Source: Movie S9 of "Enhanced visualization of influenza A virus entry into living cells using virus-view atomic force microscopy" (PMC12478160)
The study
The authors built a low-force atomic force microscope (AFM), with a soft ultra-narrow cantilever and combined with a confocal microscope, to film single influenza A virions and the surface of living MDCK (dog kidney) cells at nanometre scale.

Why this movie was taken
It belongs to a drug test. The cell was treated with EIPA (80 µM, from 30 min before virus was added), an inhibitor of macropinocytosis, to tell membrane changes of clathrin-mediated uptake from those of macropinocytosis. One panel, labelled AFM: a height map of the live cell surface, brighter is higher, full height range 400 nm. Magenta is colour added by the authors to mark the virion's shape; it is not a fluorescence signal. No fluorescence is shown. Imaged at 37°C, one frame every 5 s; the printed clock runs from -45 s to 20 s relative to a reference time set by the authors. Scale bar 1000 nm.

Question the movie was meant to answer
When macropinocytosis is inhibited, what do the virion and the cell surface around it do over about a minute?

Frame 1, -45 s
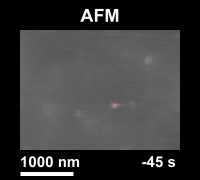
An influenza A virion sits on the upper surface of a living MDCK cell, where its hemagglutinin normally binds sialic-acid-bearing glycoproteins and glycolipids. Each bond is weak, so the particle holds on through many at once, while neuraminidase cuts sialic acids and lets it shift. From other work, the cell can take in such a virion by clathrin-mediated endocytosis, in which a coat bends a small patch of membrane inward and dynamin cuts it free. It can also use macropinocytosis, in which actin pushes up ruffles that fold over and close. EIPA blocks Na⁺/H⁺ exchangers, which probably acidifies the cytoplasm just under the membrane and weakens the Rac1/Cdc42 signalling that ruffles need. Clathrin uptake should largely remain, so the test is which membrane movements survive.

At −45 s the virion is still exposed to the AFM tip: the marked particle is roughly 100 nm wide, as expected for a spherical virion, and stands above the membrane. The surrounding membrane is nearly flat, with no ruffle or open pit visible. A few low mounds, one about 300 nm from the virion, could be short microvilli, small protrusions or unmarked particles; height alone cannot identify them. The faint streak beside the virion lies along the scan lines, so it is weak evidence for a tether.

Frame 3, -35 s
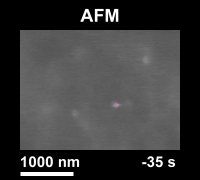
The virion is still exposed on the cell surface, and it moves relative to the membrane features around it. Over 10 s the low mounds shift together by about 50–70 nm, while the virion moves roughly 30 nm the other way, closing the gap to its faint neighbour from about 320 to 235 nm. Stage drift or whole-cell motion would carry everything equally, so it cannot explain this relative displacement. The virion is probably exchanging sialic-acid contacts as neuraminidase cuts old ones, or diffusing with its bound receptors, although a push from the tip is possible. The mounds probably follow the actin cortex or a common drift.

The streak beside the virion has faded, further weakening the tether reading. A low ridge running from the mound on the virion's other side is clearer now, possibly a cortical fold or a microvillus lying flat. No ruffle rises around the virion and no pit opens, which fits EIPA's expected effect but cannot prove it over so short a time.

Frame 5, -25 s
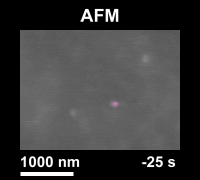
The virion stays bound but confined, shifting to and fro over tens of nanometres rather than travelling across the cell. By −30 s it has moved about 55 nm while the two clearest mounds move about 30 nm or less. By −25 s it has come back, ending only about 30 nm from its −35 s position, much as the mounds do. Many hemagglutinin–sialic acid bonds probably hold it while single bonds swap; tip pushing or uncertainty in the marked outline could also contribute.

For one frame, at −30 s, the particle and the small rise touching one side of it stand clearly higher, then drop back by −25 s. That unmarked rise, roughly 100 nm across, is present in all three frames. It might be membrane lifted locally against the particle, or an unmarked flank of the virion. The brief gain in height could be a short-lived membrane push or the virion riding up on its bonds; one frame cannot separate these from the tip's own response.

The faint neighbour has disappeared, so the earlier gap-closing is not a reliable sign of directed movement. The cortical ridge has also faded. There is still no ruffle or pit, and the virion has not been engulfed.

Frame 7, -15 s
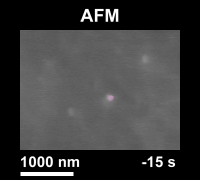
The virion breaks out of its confinement, and the membrane beside it lifts. It moves about 50 nm by −20 s and roughly 90 nm more, in the same direction, by −15 s, while the two clearest mounds shift only about 15–45 nm. The earlier "confined" reading therefore holds only until −25 s. The virion has probably rolled or slid to new sialic acids, or been carried with the membrane; tip pushing remains possible.

At −15 s a soft, one-sided bulge some 250–300 nm across spreads from the virion, where the surface was nearly flat at −20 s, and the particle itself now stands higher. This exceeds the small rise noted before, although it rests on a single frame. Local actin assembly probably pushes the membrane up. In other cells, AFM showed a similar asymmetric swelling beside closing clathrin pits, driven by actin and CIP4, so EIPA need not abolish it. No clathrin is imaged, no broad ruffle appears, and the virion remains exposed.

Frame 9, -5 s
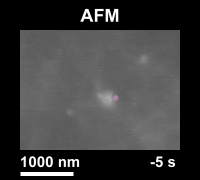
The cell is pushing up a local membrane swelling against one side of the virion. The swelling first seen at −15 s is now confirmed: it rises sharply by −10 s, then mainly widens, reaching about 350 nm across by −5 s with an arm toward a low rise behind it. Branched actin assembling under the membrane would produce growth this fast and local, although no actin is imaged.

The virion moves about 100 nm away from the swelling's centre while the two clearest mounds drift roughly 30 nm the other way. It stays at the swelling's edge as a separate round particle, with a shallow groove between them, so the advancing membrane may be pushing it, with sialic-acid bonds exchanging beneath. The virion is lower than at −15 s, but it has only returned to about the height it had on flat membrane at −45 s. It has probably come off the raised flank, and nothing here shows it sinking into a pit.

One-sided growth fits actin-assisted clathrin uptake surviving EIPA, but incomplete inhibition of ruffling is not excluded. The virion remains uncovered.

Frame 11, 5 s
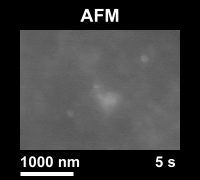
The cell's swelling spreads over the virion's position, and the virion is no longer exposed: this is the likely moment of uptake. At 0 s the virion is no longer marked, and a rounded swelling about 400 nm across, at its tallest so far, covers its last position and reaches some 50 nm beyond. Probably actin drove the membrane over a virion already seated in a pit, but no pit was seen before and the virion had kept its resting height until −5 s. AFM cannot see beneath the membrane, so scission is unproven, and the virion could instead have detached or lie hidden in the swelling.

By 5 s the swelling has lost about a third of its height and become more triangular, while the two reference mounds barely change, so this is local retraction. Actin is probably disassembling after closure. The small rise at the end of its arm is still growing and now stands out.

In COS-7 cells, one-sided swellings about 380 nm wide cap clathrin pits, closing them in roughly 20 s (PMC5953504). The width and timing here match, and no broad ruffle appears, which favours clathrin-mediated uptake surviving EIPA. Those caps were only about 40 nm high, though, and this swelling is probably taller, so a small residual ruffle remains possible.

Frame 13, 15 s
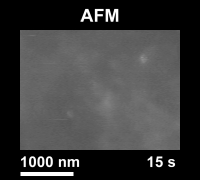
The cell is taking down the swelling, and the membrane returns towards its resting contour without re-exposing the virion. The swelling is down to less than half its peak height by 10 s, then sinks more slowly. By 15 s only a low, soft ridge about 250 nm wide remains, while the two reference mounds persist, so the collapse is local. Probably branched actin is no longer being added and is being disassembled, letting membrane tension and the cortex flatten the surface. The small rise at the arm's end loses about half its height by 10 s but does not vanish, so the whole raised area, not just the main swelling, is relaxing.

This weakens the idea that the virion was merely hidden under a fold: a particle of about 100 nm left outside should stand out as the membrane drops. Internalization is now more likely, although detachment would also leave a bare surface, and scission remains unseen. No open pit or broad ruffle follows. A small swelling that rises and falls within about 30 s fits clathrin-mediated uptake persisting under EIPA better than macropinocytosis.

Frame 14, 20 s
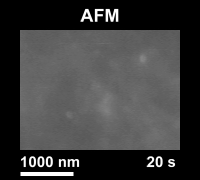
The cell has nearly finished retracting the swelling, but the membrane has not gone fully flat. A low ridge remains beside the virion's last position, about as high as at 15 s and slightly longer, with its highest part shifted by some 50 nm or more while the two reference mounds move about 20 nm or less. The fast collapse has therefore given way to slow reshaping, so the earlier "rises and falls within about 30 s" describes the main swelling, not full recovery. Leftover actin or relaxing cortex probably holds up the ridge; a virion-carrying vesicle just beneath is possible, but AFM cannot show it.

No virion reappears, no pit opens and no ruffle forms. Under EIPA, this cell still made a brief, one-sided swelling as the virion vanished. That supports clathrin-mediated uptake, although one event without a clathrin signal cannot exclude detachment or residual macropinocytosis.

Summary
Influenza A virions hold onto a cell through many weak hemagglutinin–sialic acid bonds, while neuraminidase cuts sialic acids and lets them shift. The cell can then take them in through small clathrin pits or large actin ruffles; EIPA should suppress mainly the ruffles. In other work it blocked dynamin-independent influenza entry but left the dynamin-dependent route intact (PMC3068995).

From −45 to −25 s the virion stays exposed on nearly flat membrane, shifting by tens of nanometres and standing briefly higher at −30 s. It then moves about 145 nm by −15 s, when a one-sided swelling appears. The swelling rises sharply by −10 s and reaches about 350 nm across by −5 s, with the virion at its edge and back at its resting height. At 0 s the swelling is tallest, covers the virion's last position, and the virion is no longer marked. It drops by 5 s, is below half its peak height by 10–15 s and leaves a low ridge at 20 s. No virion reappears.

Branched actin probably raised the membrane over the virion, perhaps seated in a pit, and then disassembled, but neither actin, clathrin nor a pit was seen.

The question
The movie answers this partly. Under EIPA, the virion moves laterally and then disappears as the cell raises a brief, local swelling beside and over it. The virion is exposed at −45 and −25 s, borders the swelling at −5 s, and is absent at 5 and 20 s as the membrane sinks. No broad ruffle forms at any time.

This favours clathrin-mediated uptake surviving the drug: the swelling's width and timing match those that cap clathrin pits in COS-7 cells (PMC5953504), although it is probably taller. It is not proof: no open pit, clathrin signal or scission is seen, and detachment would also leave bare membrane. In the study's Movie S7, a virion's fluorescence stays at the site for at least 35 s after the AFM loses it, so disappearance can mean uptake, but this movie has no such signal.

The study's before-and-after recording (Movie S8) shows what EIPA removes: most of the tall, elongated protrusions, leaving fewer, smaller ones. The swelling here is about as large as the largest of those leftovers, so one event cannot exclude residual ruffling or a protrusion that arose independently of the virion.

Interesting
1. The virion makes its longest one-way shift just before and as the swelling appears. It may have reached a site already prepared for uptake, or its new contacts may have triggered one. Confidence is low, since tip pushing is possible and one earlier step was nearly as large. Filming labelled clathrin and actin together with AFM, at several tip forces, would show which comes first.

2. The swelling grows from one side and sends an arm toward a separate low rise. That spot is flat until −20 s, rises along with the swelling, peaks at 5 s, after the swelling itself, and is still faintly present at 20 s. Actin assembly may have spread outward from the first site. The asymmetry and delay are clear; their cause is a guess. Arp2/3 or CIP4 inhibition, compared across many events, would test it.

3. At 20 s the highest part of the remaining ridge lies roughly 250–300 nm from the virion's last position. Slowly relaxing cortex therefore seems likelier than a vesicle directly beneath the entry point, although a vesicle could have moved. Confidence is moderate to low. Longer recording with labelled virus and F-actin would separate these.

